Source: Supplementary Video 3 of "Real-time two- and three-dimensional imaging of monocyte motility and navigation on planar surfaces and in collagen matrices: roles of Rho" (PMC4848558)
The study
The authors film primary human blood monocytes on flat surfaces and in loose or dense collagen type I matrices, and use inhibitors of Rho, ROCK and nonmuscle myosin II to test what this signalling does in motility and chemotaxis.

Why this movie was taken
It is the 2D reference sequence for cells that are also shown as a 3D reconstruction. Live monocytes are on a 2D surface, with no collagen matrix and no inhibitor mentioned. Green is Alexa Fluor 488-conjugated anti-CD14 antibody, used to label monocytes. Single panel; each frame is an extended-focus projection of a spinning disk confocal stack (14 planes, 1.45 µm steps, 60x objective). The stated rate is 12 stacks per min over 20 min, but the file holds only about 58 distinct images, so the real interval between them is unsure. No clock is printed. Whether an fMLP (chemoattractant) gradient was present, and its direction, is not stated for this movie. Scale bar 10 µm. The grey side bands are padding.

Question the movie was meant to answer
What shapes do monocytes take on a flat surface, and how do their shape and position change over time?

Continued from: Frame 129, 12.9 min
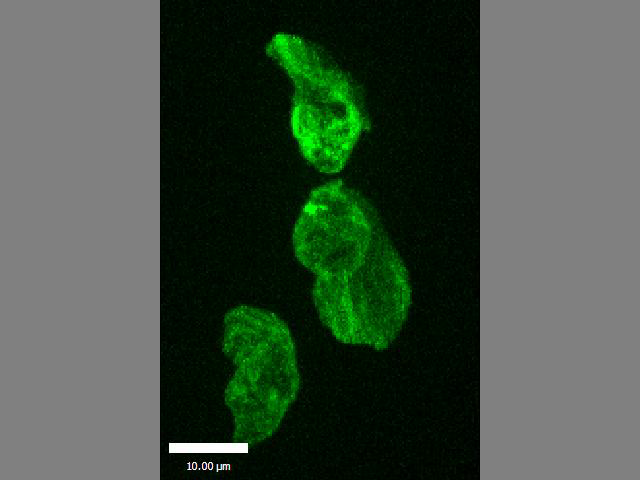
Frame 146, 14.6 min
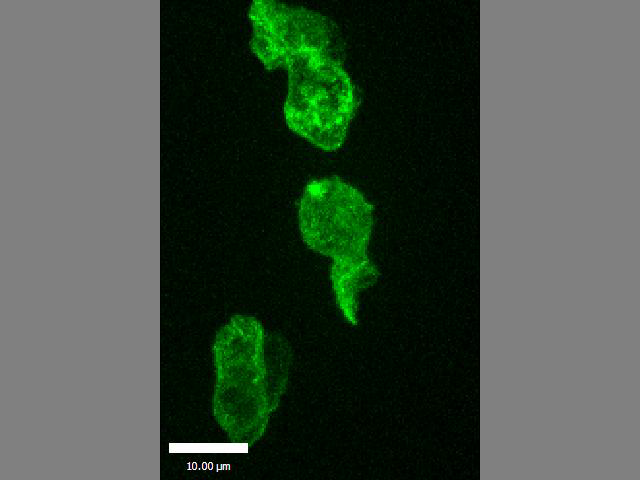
The polarised monocyte narrows its lamella to a strip, so its new front did not hold. The sheet draws in slowly, then fast, from about 12 µm wide to a CD14-rich strip 2-3 µm wide whose tip then withdraws about 3 µm. The 3D reconstruction also loses area here, so part of the sheet was probably retracted, by loss of actin assembly or stronger contraction; but a bright crest runs along body and strip, so the strip is probably the edge of a remaining upright sheet. The body becomes a smooth sphere and shifts about 2 µm toward the uppermost cell, taking the knob along; this weakens the knob's reading as an adherent tail. Late on, a 2 µm lobe sprouts from the strip's flank.

The uppermost monocyte keeps its direction: its narrow tip fans into a sheet over 10 µm wide and advances more than 4 µm, partly out of view. Its rear follows by almost 3 µm, widening the gap, and a waist forms behind the sheet, probably by cortical contraction.

The lowest monocyte narrows into an elongated body, then exposes a dim lamella about 3 µm wide toward its neighbour, partly by extension and partly because the body draws away.

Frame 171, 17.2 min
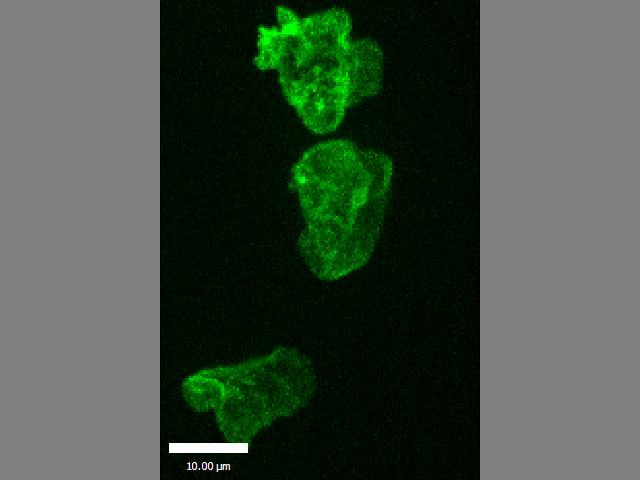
The polarised monocyte moves from a narrow strip to renewed spreading and carries its body toward the uppermost cell. It sends a spike from the old rear that broadens and reaches that cell, then draws back so that a narrow gap reopens, while the strip shortens about 6 µm despite its sprouting lobe; the strip was not a firm anchor. The strip re-extends, then a sheet opens rapidly along the flank and far end, partly withdrawing late. Actin assembly has probably restarted at several places. The knob lies behind the new margin and has broken into patches, further weakening its tail reading.

The uppermost monocyte loses its front: the sheet narrows and crumples into a jagged CD14-rich mass, ending its persistent crawl. Its rear still advances about 2 µm, probably by contraction, and a new lamella opens about 4 µm on one flank.

The lowest monocyte turns its long axis by nearly a right angle, pivoting over a narrow foot that keeps its place in the 3D reconstruction. Its lamella first advances about 5 µm, then partly withdraws, while the former end crumples into CD14-rich folds that swing to the opposite side as a curled lobe, a possible rear.

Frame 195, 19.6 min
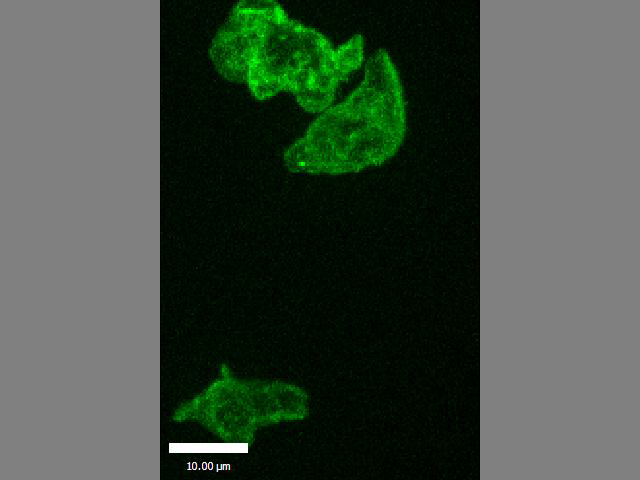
The polarised monocyte now makes its largest move, carrying its whole body about 10 µm toward and alongside the uppermost cell. Its sheet, which the 3D reconstruction shows as a raised, curved crest, advances about 13 µm in bursts past that neighbour's flank, while the old far end separates as a lobe and is absorbed steadily, withdrawing a similar distance. Protrusion and retraction are therefore coupled, probably by actin assembly ahead and cortical contraction behind. The knob shifts only about 2 µm and finally marks a tapered corner, so I dismissed its tail reading too readily. The straight margin beside the neighbour suggests confinement, although a projection cannot prove contact.

The uppermost monocyte reverses its lamellae: the flank facing the newcomer collapses to a small flap, while the crumpled mass opposite reopens as a smooth lobe gaining about 6 µm. Its rear follows by 2-3 µm. Approach of the neighbour may have biased this switch, but earlier switches needed no contact.

The lowest monocyte narrows its lamella to a tongue and draws its curled lobe into a point, with little net travel.

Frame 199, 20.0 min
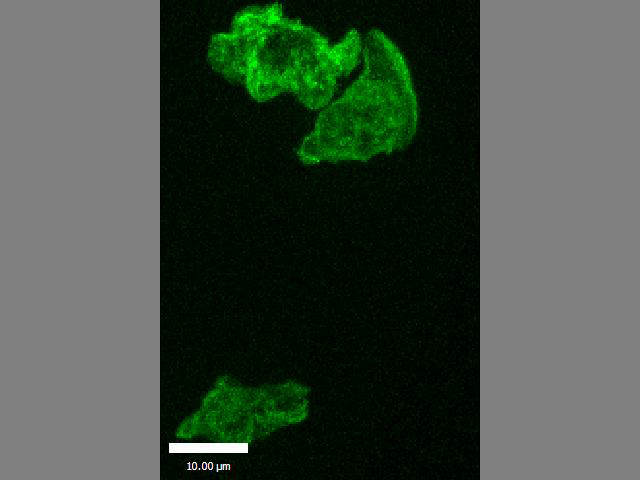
The polarised monocyte keeps crawling past the uppermost cell, now with all its margins moving together. Its tip gains about 2.5 µm and its outer flank about 1.5 µm, while the rear margin and tapered corner follow by 1-2 µm. The rear edge turns from smooth to scalloped, as expected if contraction pulls it in between a few remaining adhesions. The CD14-rich spot at the trailing corner moves about 1.5 µm with it and fades toward the level of the rest of the cell, so the tail is being dragged along rather than holding.

The uppermost monocyte stays in place: its outer margin draws back about 1 µm with a jagged edge and its smooth lobe shrinks slightly, so that new front is already faltering. A narrow gap persists beside the newcomer, but the small flap there thickens.

The lowest monocyte absorbs its side spike, notches its tongue and swings its point about 2 µm, without net travel. Overall, these monocytes reshape constantly on a flat surface, partly by swinging raised sheets, but move far only when protrusion and rear retraction stay coupled.

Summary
Monocytes explore this flat surface by building, swinging and folding thin lamellae, probably through actin assembly at the margin and cortical contraction behind it. CD14 shows only the membrane, so both mechanisms are inferred. The 3D reconstruction of the same stacks (Supplementary Video 4) shows that the polarised cell's fan is a raised sheet, so some edge movements here are tilt, not growth or loss. Leukocytes can make such free-standing lamellae on glass (PMC5614560). The uppermost cell had one broad sheet and a CD14-rich rear at 2.7 min, but retracted the sheet from 2.7 to 3.4 min and was compact at 7.0 min. It crawled away from its neighbours from 10.1 to 14.6 min, then lost its front again by 17.2 min. The polarised cell swung its sheet through an edge-on thread (3.9 min) into a fan (5.2 min), and narrowed it to a strip by 14.6 min. It then carried its body about 10 µm alongside the uppermost cell by 19.6 min. The lowest cell swung about a narrow foot with little net travel. Large displacement came only when rear retraction followed protrusion.

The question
The movie answers this clearly for outline and partly for movement. Monocytes took on multilobed forms (0.0 min), a front sheet with a narrow rear (2.7 min), compact bodies and broad fans (7.0 min), a rounded body with several lamellae (11.8 min) and a crescent-like crawling form (20.0 min). Each cell passed through several shapes, but a projection hides height, so a thread or strip can be a tall sheet. Between first and last frames the polarised cell's outline centre moved about 24 µm, the uppermost about 14 µm (partly out of view at the end) and the lowest about 3 µm, after an excursion of about 10 µm. Three continuously followed cells, an uncertain frame interval and an unknown chemoattractant state prevent reliable speeds or any conclusion about chemotaxis, and Rho's role is untested here.

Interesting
1. Narrow rear structures outlast fronts. The polarised cell kept a CD14-rich knob through many front changes (0.0-11.8 min), and it can be followed to the trailing corner at 19.6 min; the lowest cell kept a foot within about 2-3 µm in 3D throughout. Confidence is moderate: the knob swelled into a hollow sphere twice (around 2.7 and 9-10 min) and broke into patches at 17.2 min. Imaging myosin II and adhesion markers, with and without ROCK inhibition, would test this.

2. Parallel ribs crossed the fan and turned with it (0.0, 1.6, 2.7 min). They could be membrane folds or surface over actin bundles, but their spacing, about 1.4-2.3 µm, is also what 1.45 µm focal steps through a tilted sheet could produce. Finer focal steps with actin labelling could decide.

3. Cells sometimes redirected protrusion near neighbours (7.7, 10.1-11.8 min), and two ended with closely matched margins (20.0 min). Contact may steer them, but confidence is low because fronts also switched without contact. Comparing turns in isolated and meeting cells, using two membrane labels and unprojected stacks, would test this.

